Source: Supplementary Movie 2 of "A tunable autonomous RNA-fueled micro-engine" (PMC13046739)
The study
The authors build a cell-free device from four DNA origami rods (each ~410 nm) with a single-stranded DNA hinge between the first two. The first rod is attached to the glass; the far end carries a 500 nm FITC-dyed polystyrene bead. They track the bead by fluorescence microscopy to test how an RNA linker and the enzyme RNase H affect the device.

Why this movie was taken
It is a control with RNA linker (100 nM) and no RNase H. Right: raw video of the bead, with a labelled reference particle, fixed to the substrate for drift correction; scale bar 4 µm. Middle: two-dimensional bead positions (axes in µm) with a trajectory drawn over them. Left: relative position against time; below zero is scored as unfolded, above zero as folded. Blue, no RNA or RNase H; red, RNA only; grey, RNA plus RNase H; black, smoothed trace. The whole trace is always shown; the vertical line appears to mark current time, about 105 to 205 s. Played at 10× real time.

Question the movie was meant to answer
Where does the bead move, and which state is the device in, with RNA but no RNase H?

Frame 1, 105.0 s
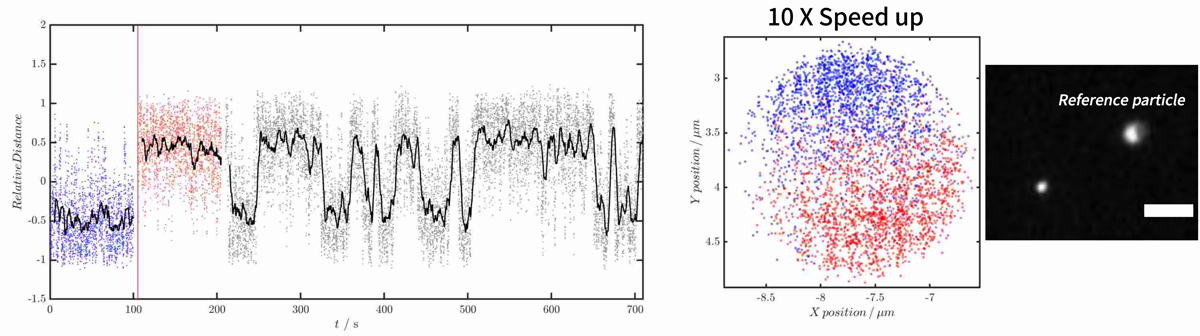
The device is a single-molecule lever: four stiff DNA origami rods in series, the first fixed to the glass and joined to the second by a flexible single-stranded DNA hinge. The other three rods form an arm of about 1.2 µm that swings the fluorescent bead under thermal motion. The RNA linker probably base-pairs with DNA strands on both sides of the hinge and holds the first two rods folded. RNase H is known to cut RNA only when it is paired with DNA (PMC9719913), so it should destroy the bridge and let the hinge reopen, and fresh RNA could then refold it. Here the enzyme is absent, which tests whether the linker alone keeps the device shut.

The bead starts deep on the folded side, but one position does not fix the state. The smoothed trace, which averages roughly the preceding 5 s, begins only near 110 s, at about +0.5, against about −0.5 before RNA. So the device was probably already folded here. The bead positions with and without RNA fill largely opposite, overlapping parts of one disc about 2 µm wide, so the linker biases where the arm points but leaves it mobile. That radius of about 1 µm lies within the arm's reach. The folding step itself is not filmed; it fell before this window, probably during the solution change.

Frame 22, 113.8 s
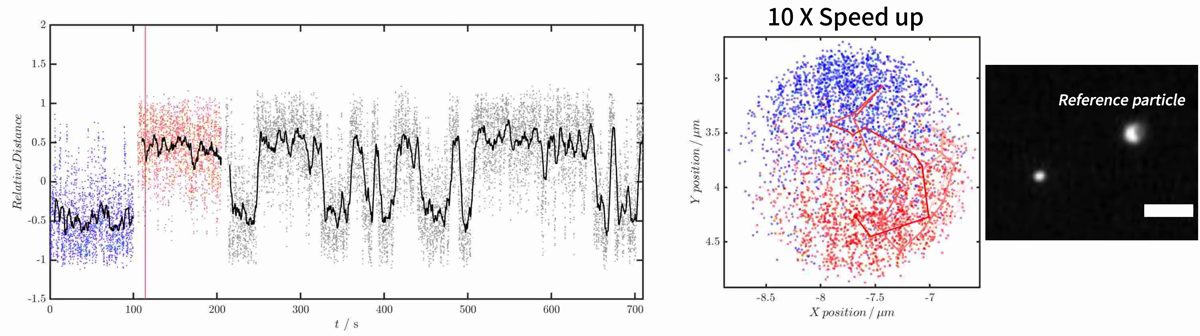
The device stays folded through this interval while the arm keeps swinging under thermal motion. The bead wanders mainly through the region it favours with RNA, yet it crosses well into the RNA-free region at 105.8 s and again at 113.4 s. Each time it is back deep on the folded side within about half a second, by 106.3 and 113.8 s. The smoothed trace appears near 110 s at about +0.5 and slips to about +0.35 by 113.8 s, whereas real switching would hold it near −0.5. So one bead position cannot report the hinge state; only an average over many positions can.

The linker probably stays paired across the hinge while flexibility elsewhere in the arm lets the bead roam. A brief opening and reclosing of the hinge would look similar and is not excluded. The bead's image spreads into a broad, lobed spot at 106.7, 107.9 and 109.2 s and is sharp in between, while the fixed reference particle barely changes. The arm therefore probably swings in height as well, within fractions of a second, though fast motion during exposure could contribute.

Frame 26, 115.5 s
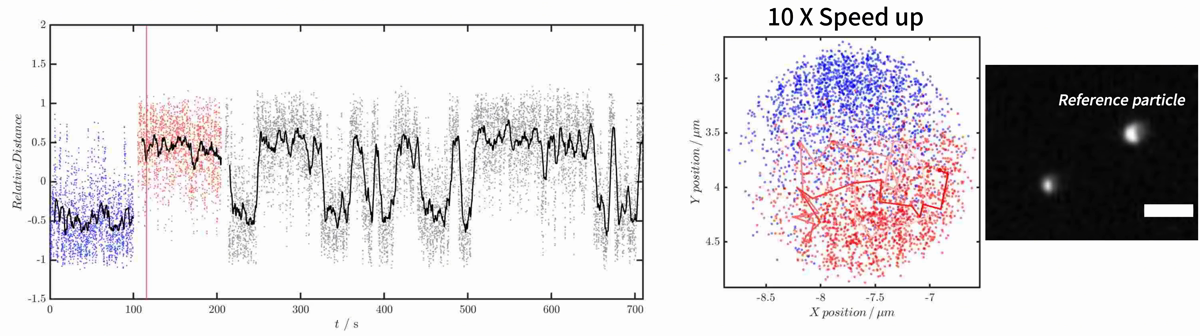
The linker-held device stays folded, although a run of visits to the border and beyond pulls its average to an early low. The arm had already come back from the RNA-free region by 113.8 s. By 114.6 s the bead's path runs mostly along the border between the two regions, and by 115.0 s it lies deep on the RNA-favoured side. The arm then sweeps about 1.3 µm sideways across that side by 115.5 s. This motion runs mostly across the folding direction, so the bead moves far with little change in folded score. The smoothed trace lies near +0.3; because it averages about the preceding 5 s, it still carries the excursion and the border visits.

The quick return makes true unfolding less likely, since the later unfolded stretches with RNase H often last tens of seconds. At 100 nM, capturing a fresh RNA would probably take several seconds. A linker that let go on one side only could still re-pair this fast.

The bead image stretches at 114.6 s while the reference stays compact, which supports fast motion during exposure, although blended video frames could look similar.

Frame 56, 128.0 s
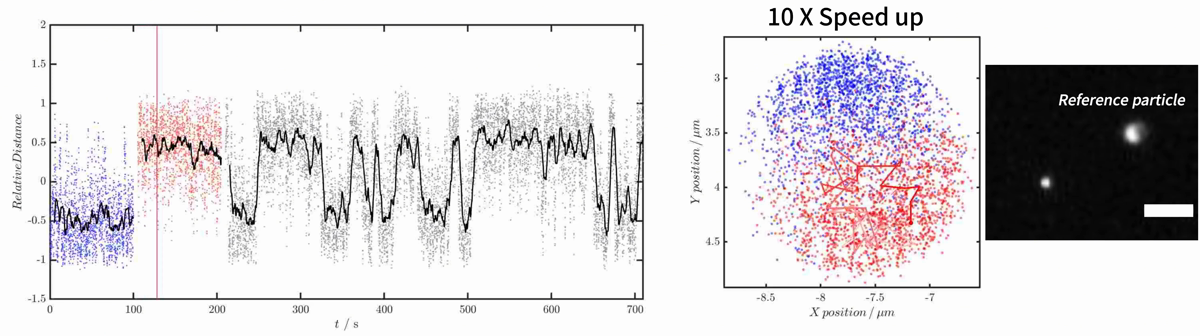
The linker keeps the device folded through these 12 s while the arm explores nearly the whole region the fold allows. The bead circles deep on the RNA-favoured side near 117.6 s, shifts to one flank by 119.6 s and reaches the opposite rim by 121.7 s. It lies at the far edge of the folded region by 123.8 s, crosses most of the disc's width around 125.9 s, and is back inside by 128.0 s. The displayed tracks touch the border with the RNA-free region but show no stay beyond it, and the smoothed trace stays at about +0.35 to +0.6.

The arm therefore swings within seconds, while the folded state outlasts many swings. The fold probably restricts the hinge without locking the arm's direction, leaving sideways freedom at flexible joints or the surface attachment. With no RNase H to cut the RNA, a stable RNA–DNA bridge is the simplest explanation, although quick partial release and re-pairing would be hidden in this thermal motion.

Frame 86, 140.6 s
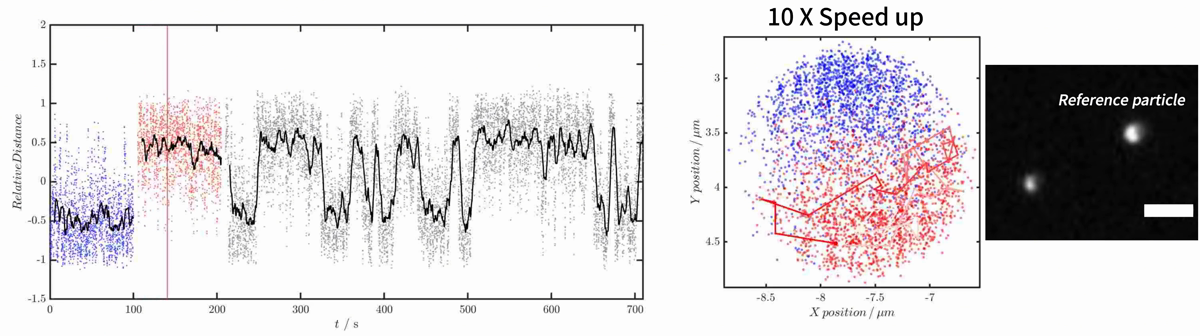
The RNA linker keeps the device folded on average, but the arm now makes four brief excursions past the border as well as swinging from flank to flank. The bead dips into the RNA-free region on the sparser flank around 129.5 s and is back on the folded side by 129.7 s. It reaches the favoured flank near the border by 132.2 s and is deep on the folded side by 134.3 s. It then enters the RNA-free region three more times, around 135.1, 137.2 and 138.4 s, each time returning within about half a second. The track shown at 140.6 s spans about 1.8 µm, nearly the disc's full width. The smoothed trace stays near +0.35 to +0.55, so the excursions are too short to count as unfolding. The bead's broader, dimmer image at 140.6 s again suggests a change in height.

Three visits within about 4 s, on both flanks, are probably thermal flexing around an intact RNA bridge, though brief release and re-pairing of one linker end would look the same. About 35 s without sustained reopening is what an uncut bridge predicts, but it is weak evidence alone. With RNase H later, some folded stretches last about 75 to 140 s, so this single device's roughly 100 s control cannot by itself show that the enzyme is needed for unfolding.

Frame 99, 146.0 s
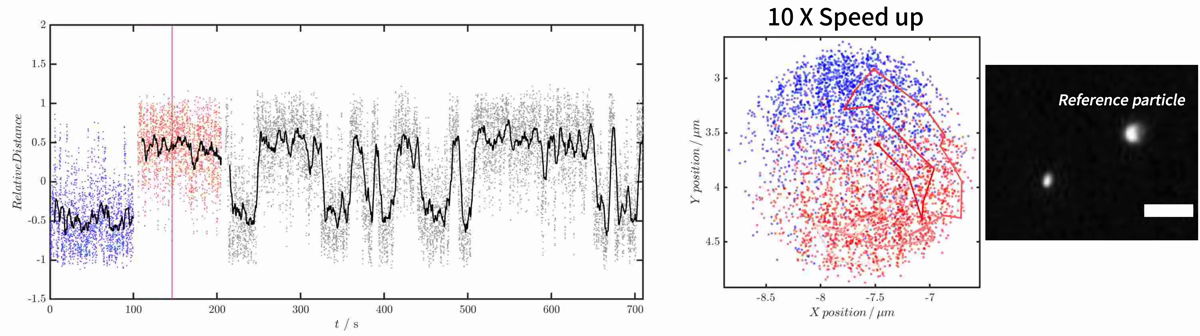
The linker-held device makes a brief excursion deep into the RNA-free region at the end of this interval, but nothing indicates a lasting unfolding. Until 145.2 s the arm mostly swings on the folded side. Around 142.2 to 142.7 s, however, the bead takes several positions in the RNA-free fringe, and near 143.5 s it brushes past the border again, falling back each time. By 146.0 s its path has run up one flank into the heart of the RNA-free cloud, turned, re-entered the folded side and come back to near the border. The whole loop takes less than about a second, while the smoothed trace stays near +0.4 to +0.5.

Capturing a fresh RNA at 100 nM would probably be slower than this return. The likelier causes are flexing at other joints or the surface attachment with the RNA bridge intact, or one end of the linker letting go and re-pairing. Bead position alone cannot separate these. The excursion does suggest that the RNA bridge makes this region rare for the arm rather than closing it off.

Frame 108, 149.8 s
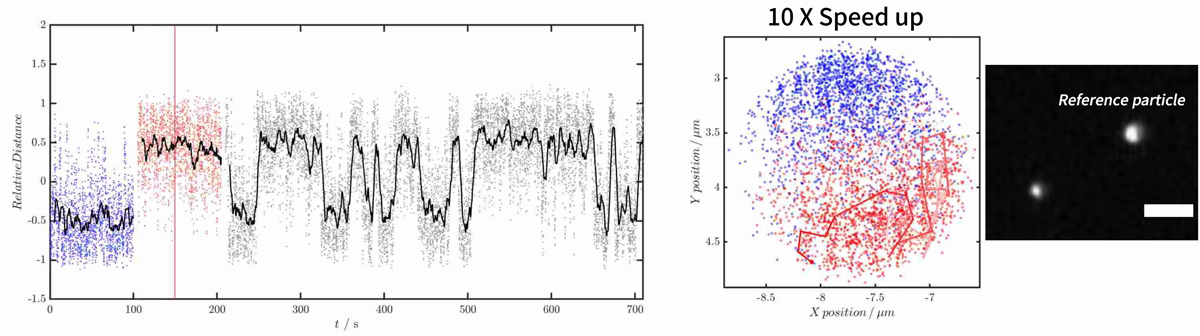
The RNA linker still holds the device folded: after its loop through the RNA-free region, the arm comes fully back and stays on the folded side. The bead reaches one flank deep in that side by 147.3 s, then crosses more than 1 µm to the opposite flank by 147.7 s. It works up and down that flank until about 149.4 s, touching the border without a deep excursion, and sweeps back across by 149.8 s. The smoothed trace stays near +0.5.

These half-second crossings refine my earlier "swings within seconds". They are about the pace expected for a 500 nm bead diffusing in water, so the arm needs no drive from RNA, which probably only sets which region is favoured. The stay of over a second on one flank is probably chance: the bead kept moving there by close to 1 µm, which argues against sticking to the glass. The full return also fits the brief excursion having left the RNA bridge intact, although rapid re-pairing remains possible.

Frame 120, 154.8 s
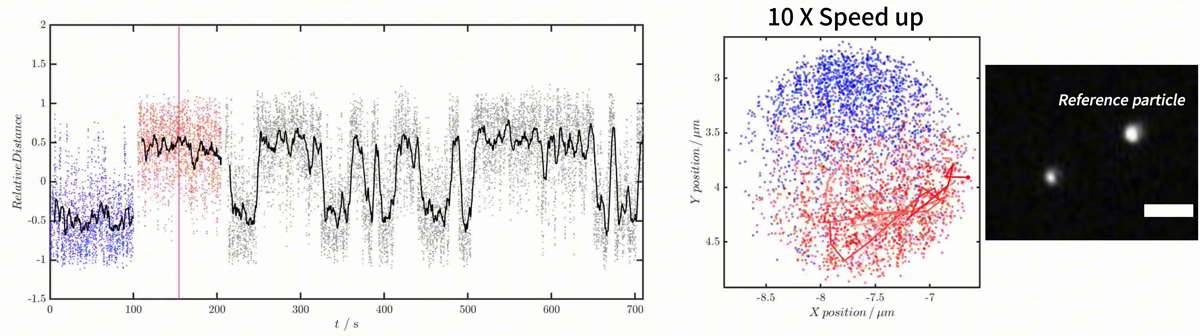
The RNA linker keeps the device folded through these 5 s, and the arm makes no deep excursion into the RNA-free region. From deep on the folded side, the bead swings up one flank toward the border by 150.6 s, and its path approaches the rim there again by 151.4 s. It then drops back to the deep edge by about 153.1 s. By 154.8 s it has swept out to the same flank's rim, about 1 µm from the disc's centre, so the arm is probably stretched almost flat along the glass. The smoothed trace stays near +0.5.

My earlier reading of the stay on this flank as chance may be incomplete: the RNA-favoured cloud itself leans that way, so the fold probably sets an oblique resting direction. The bead leaves and returns freely, which still argues against sticking. Halfway through the RNA-only period, no lasting reopening has appeared, consistent with an uncut RNA bridge.

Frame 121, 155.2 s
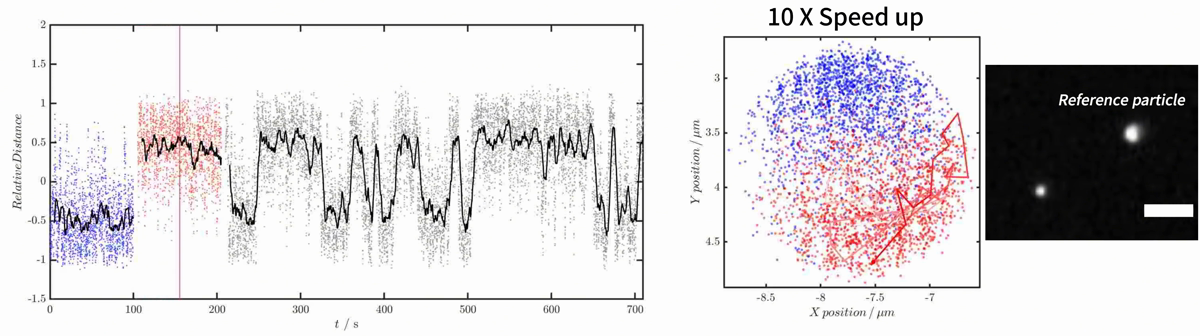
The RNA linker still holds the device folded: the arm makes another short excursion, this time along the rim, and then returns deep into the folded side, all within about 0.4 s. From its outstretched position the bead moves about 0.6 µm along the disc's edge into the sparse flank bordering the RNA-free region. Staying about 1 µm from the disc's centre means the arm turned by roughly 30° while still extended. It then cuts back inward and ends near the deep edge of the RNA-favoured cloud, about 1.6 µm away, a distance still plausible for thermal diffusion. The smoothed trace stays near +0.55.

So rapid a return is most simply explained by flexing at other joints or the surface attachment, with the RNA bridge intact. The bead's image was broad at the rim and is compact now. In this record the bead tends to look broader toward the rim and sharper near the centre, so the rim blur probably means that the outstretched arm brings the bead down near the glass, out of focus. Motion during exposure may add to it.

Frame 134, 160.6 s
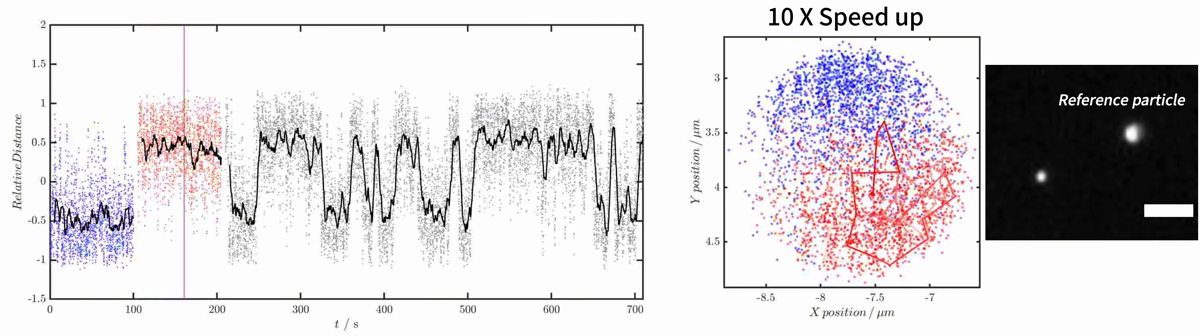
The RNA linker keeps the device folded while the arm makes three short visits to the border with the RNA-free region. Each visit reverses within about a second. The bead climbs from deep on the folded side and runs inward along the border by 156.0 s, drops back to the deep edge by 156.9 s, and touches the border again on one flank by 157.7 s. It then sweeps more than 1 µm across the deep side by 159.0 s. By 160.6 s it has dipped into the fringe of the RNA-free cloud and fallen back. The smoothed trace stays near +0.5.

These visits enter at different places and all end in return, as expected for an arm fluctuating around a resting direction set by an intact RNA bridge. Repeated release and re-pairing of one linker end remains possible but seems less simple. The last path also passes close to the disc's centre, so the arm probably lifts off the glass or bends at its joints as it crosses, rather than only sweeping around the rim.

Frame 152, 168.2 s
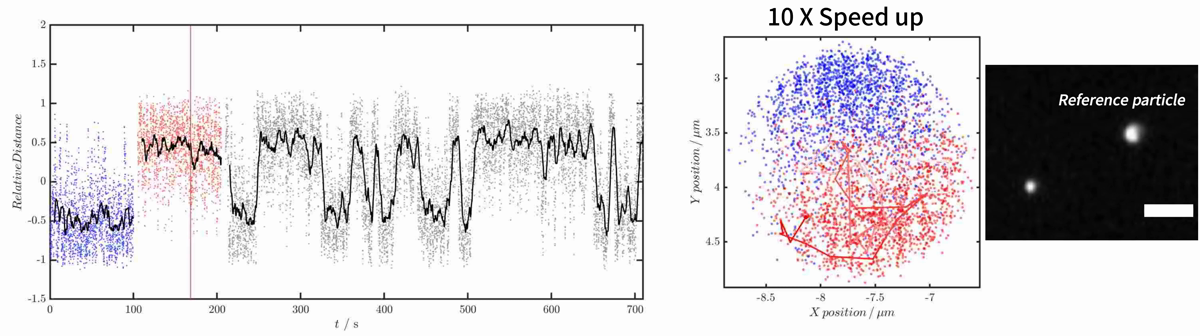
The RNA linker still holds the device folded, but the arm now spends more time near the border with the RNA-free region. The bead is deep on the folded side at 161.9 s. By 163.2 s its path runs along the border for more than 1 µm, and by 164.4 s it has gone round the rim of the favoured flank and returned to the deep edge. After another deep visit at 165.7 s, it runs along the border again by 166.9 s. It then drops back and crosses to the sparsely visited opposite flank by 168.2 s.

The smoothed trace sags from about +0.5 to +0.4, entering a dip that bottoms near +0.15 a few seconds later. Border runs alone could pull the average down this way, with the RNA bridge intact. Repeated partial release of the linker could do the same. A lasting opening of the hinge is less likely, because the bead keeps returning to the deep edge between border runs.

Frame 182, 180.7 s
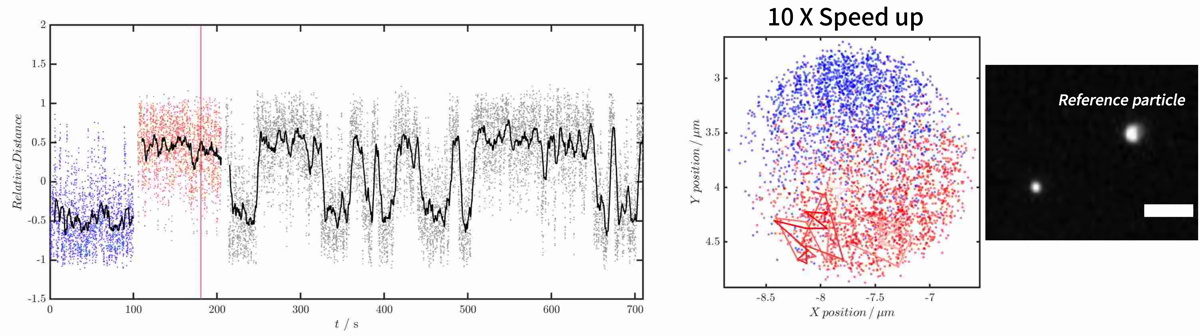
The RNA linker loses some of its hold on the arm's direction for a few seconds, then the device recovers its usual folded bias without switching. The bead enters the RNA-free fringe at 169.0 s and keeps crossing the border until about 170.5 s. It drops deep for about a second, climbs the sparser flank into the RNA-free side by 172.4 s and falls straight back. Further border crossings follow near 174 and 176.5 s. It then stays mostly folded, ending deep on the sparser flank at 180.7 s.

The smoothed trace bottoms near +0.15 to +0.2 around 171 to 173 s, the lowest of the RNA-only period, then returns to about +0.5. As it averages about the preceding 5 s, this low reports the cluster of visits between about 168 and 172 s. Lasting opening would hold it near −0.5, and most of these visits stay in the fringe rather than reaching where the bead settles without RNA. A cluster of thermal excursions with the RNA bridge intact could explain the dip. So could a hinge opening lasting a second or so; one linker end letting go and re-pairing would suit this better than capture of fresh RNA.

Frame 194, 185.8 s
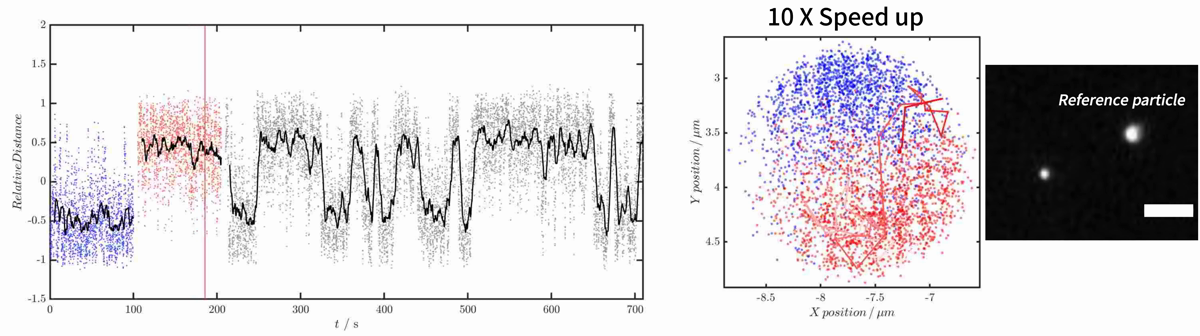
The RNA linker keeps the device folded overall, but the arm makes two excursions toward the RNA-free side, the second longer and deeper. From deep on the folded side at 182.4 s, the bead crosses the border and dips into the RNA-free fringe, then drops back by 183.2 s. It stays deep through 184.9 s. By 185.8 s it has climbed to the outer part of the RNA-free region, taken several successive positions there, and returned to near the border, all within about 0.9 s. The smoothed trace eases from about +0.5 to just under +0.4.

Lingering there makes a brief loosening of one linker end somewhat more plausible than in a single out-and-back swing. Yet this entry lies on the flank toward which the folded cloud leans, so thermal flexing with an intact RNA bridge remains simplest.

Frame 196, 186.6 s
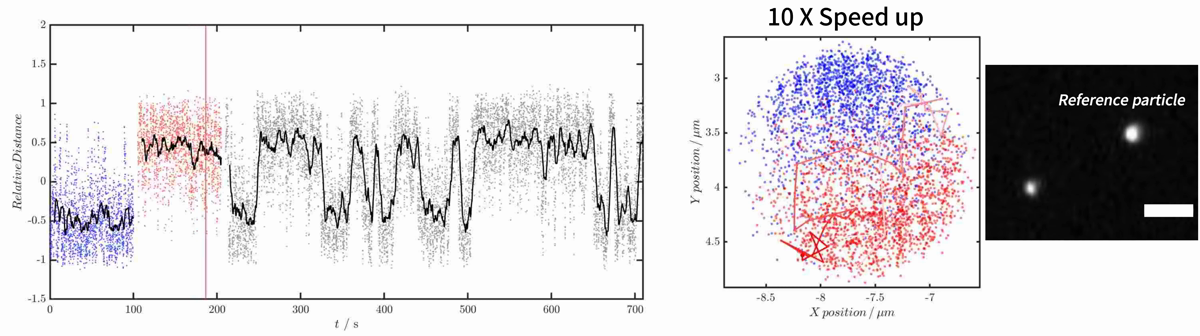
The RNA linker still holds the device folded: the arm's excursion into the RNA-free region ends in a full return, carrying the bead almost to the opposite rim in about 0.8 s. From near the border the bead first crosses about 1 µm along it, passing close to the disc's centre, so the arm probably lifts or bends at its joints there. By 186.2 s it has dropped into the folded side. By 186.6 s it is at the deep edge on the sparser flank, taking several positions within about 0.4 µm. The smoothed trace stays near +0.4.

So complete a return weakens the suggestion that the earlier lingering meant a loosened linker end, although rapid re-pairing remains possible. The tight cluster lies about 0.9 µm from the centre, where a nearly fully extended arm probably leaves the bead little room to move outward. Brief contact with the glass could also confine it, but the stay is too short to tell.

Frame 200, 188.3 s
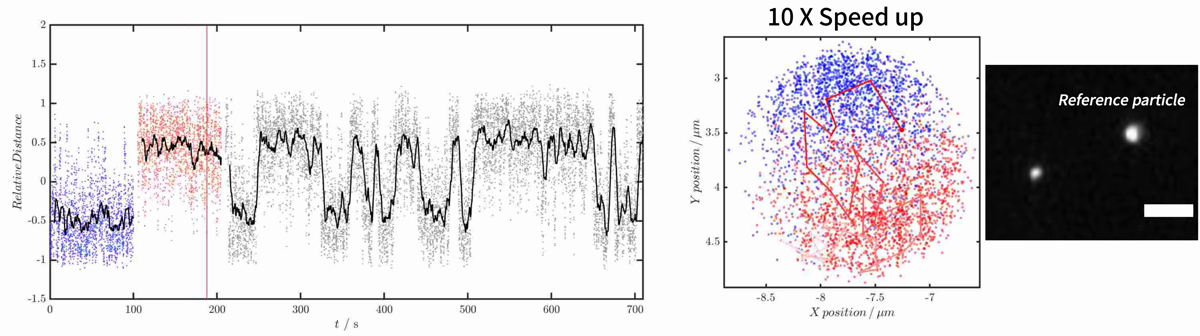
The RNA linker keeps the device folded on average, but the arm now makes one of its deeper excursions across the RNA-free region. By 187.4 s the bead has left its tight cluster and swept along the deep edge, so any contact with the glass was brief. It loops through the favoured flank and reaches the disc's centre by 187.8 s. Its image dims there while the reference stays bright, which supports the arm lifting off the glass as it crosses.

By 188.3 s the bead has dropped back, climbed the sparser flank, taken several positions in the heart of the RNA-free cloud, and come down to its fringe on the other flank. The smoothed trace stays near +0.4. This entry is not on the flank toward which the folded cloud leans, so that lean cannot explain every excursion. Thermal flexing with the bridge intact still fits, but brief release of one linker end is equally hard to exclude, because the bead has not yet returned.

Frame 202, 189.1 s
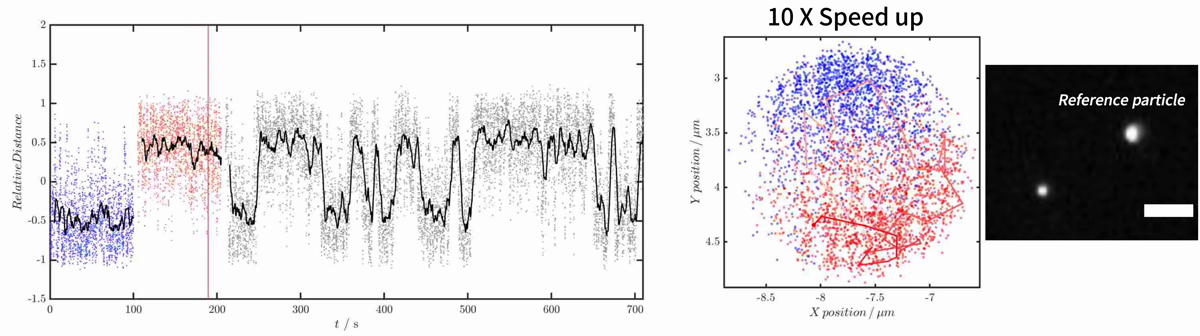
The RNA linker still holds the device folded: the deep excursion into the RNA-free region ends in the return that was pending, within about 0.4 s. The bead drops from the fringe to the border, makes a brief jog back up along the rim of the favoured flank, then rounds that rim and circles deep on the folded side by 188.7 s. By 189.1 s it has looped through the deep edge and crossed to the sparser flank, the last crossing including a single step of about 0.7 µm. That step is large for the tracking interval but still plausible for a freely diffusing 500 nm bead. The smoothed trace stays near +0.4.

The whole excursion lasted under about a second, too short for RNA loss and capture of a fresh strand at 100 nM to be likely. Thermal flexing with the RNA bridge intact remains simplest. Re-pairing of one linker end, which stays close to its partner strand, could be this fast and is not excluded.

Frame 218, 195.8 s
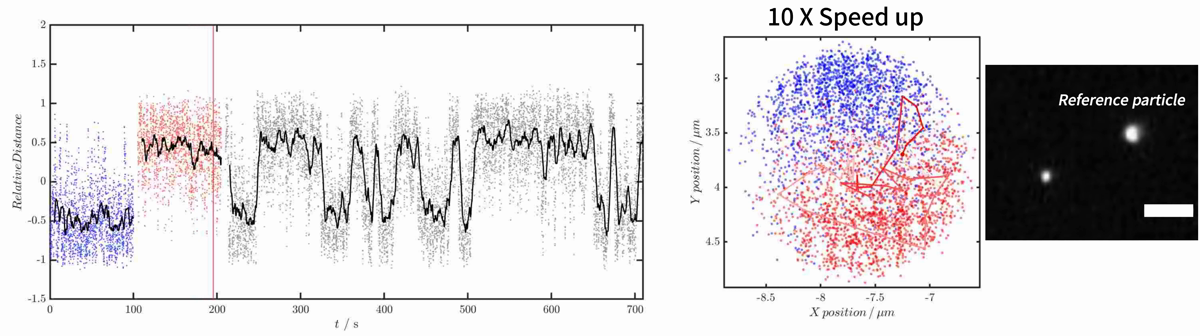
The RNA linker still holds the device folded on average, but over these seconds the arm moves from the deep side to the border and then briefly into the RNA-free region. The bead sweeps out to the sparser rim and circles the deep edge by 190.4 s. By 191.2 s it has made a quick out-and-back trip to the border on the favoured flank. Around 193.3 to 194.1 s it works on that flank, looping at the border, then sweeps across to the sparser flank and back deep by 195.0 s. By 195.8 s it has run inward along the border, climbed into the RNA-free cloud and dropped back to its fringe, all within about 0.8 s.

The smoothed trace rises to about +0.45 near 193 s and slips back to about +0.35, as a cluster of border visits would produce with the RNA bridge intact. The last excursion is nearly reversed, so lasting opening is unlikely, though brief release and re-pairing of one linker end would look the same.

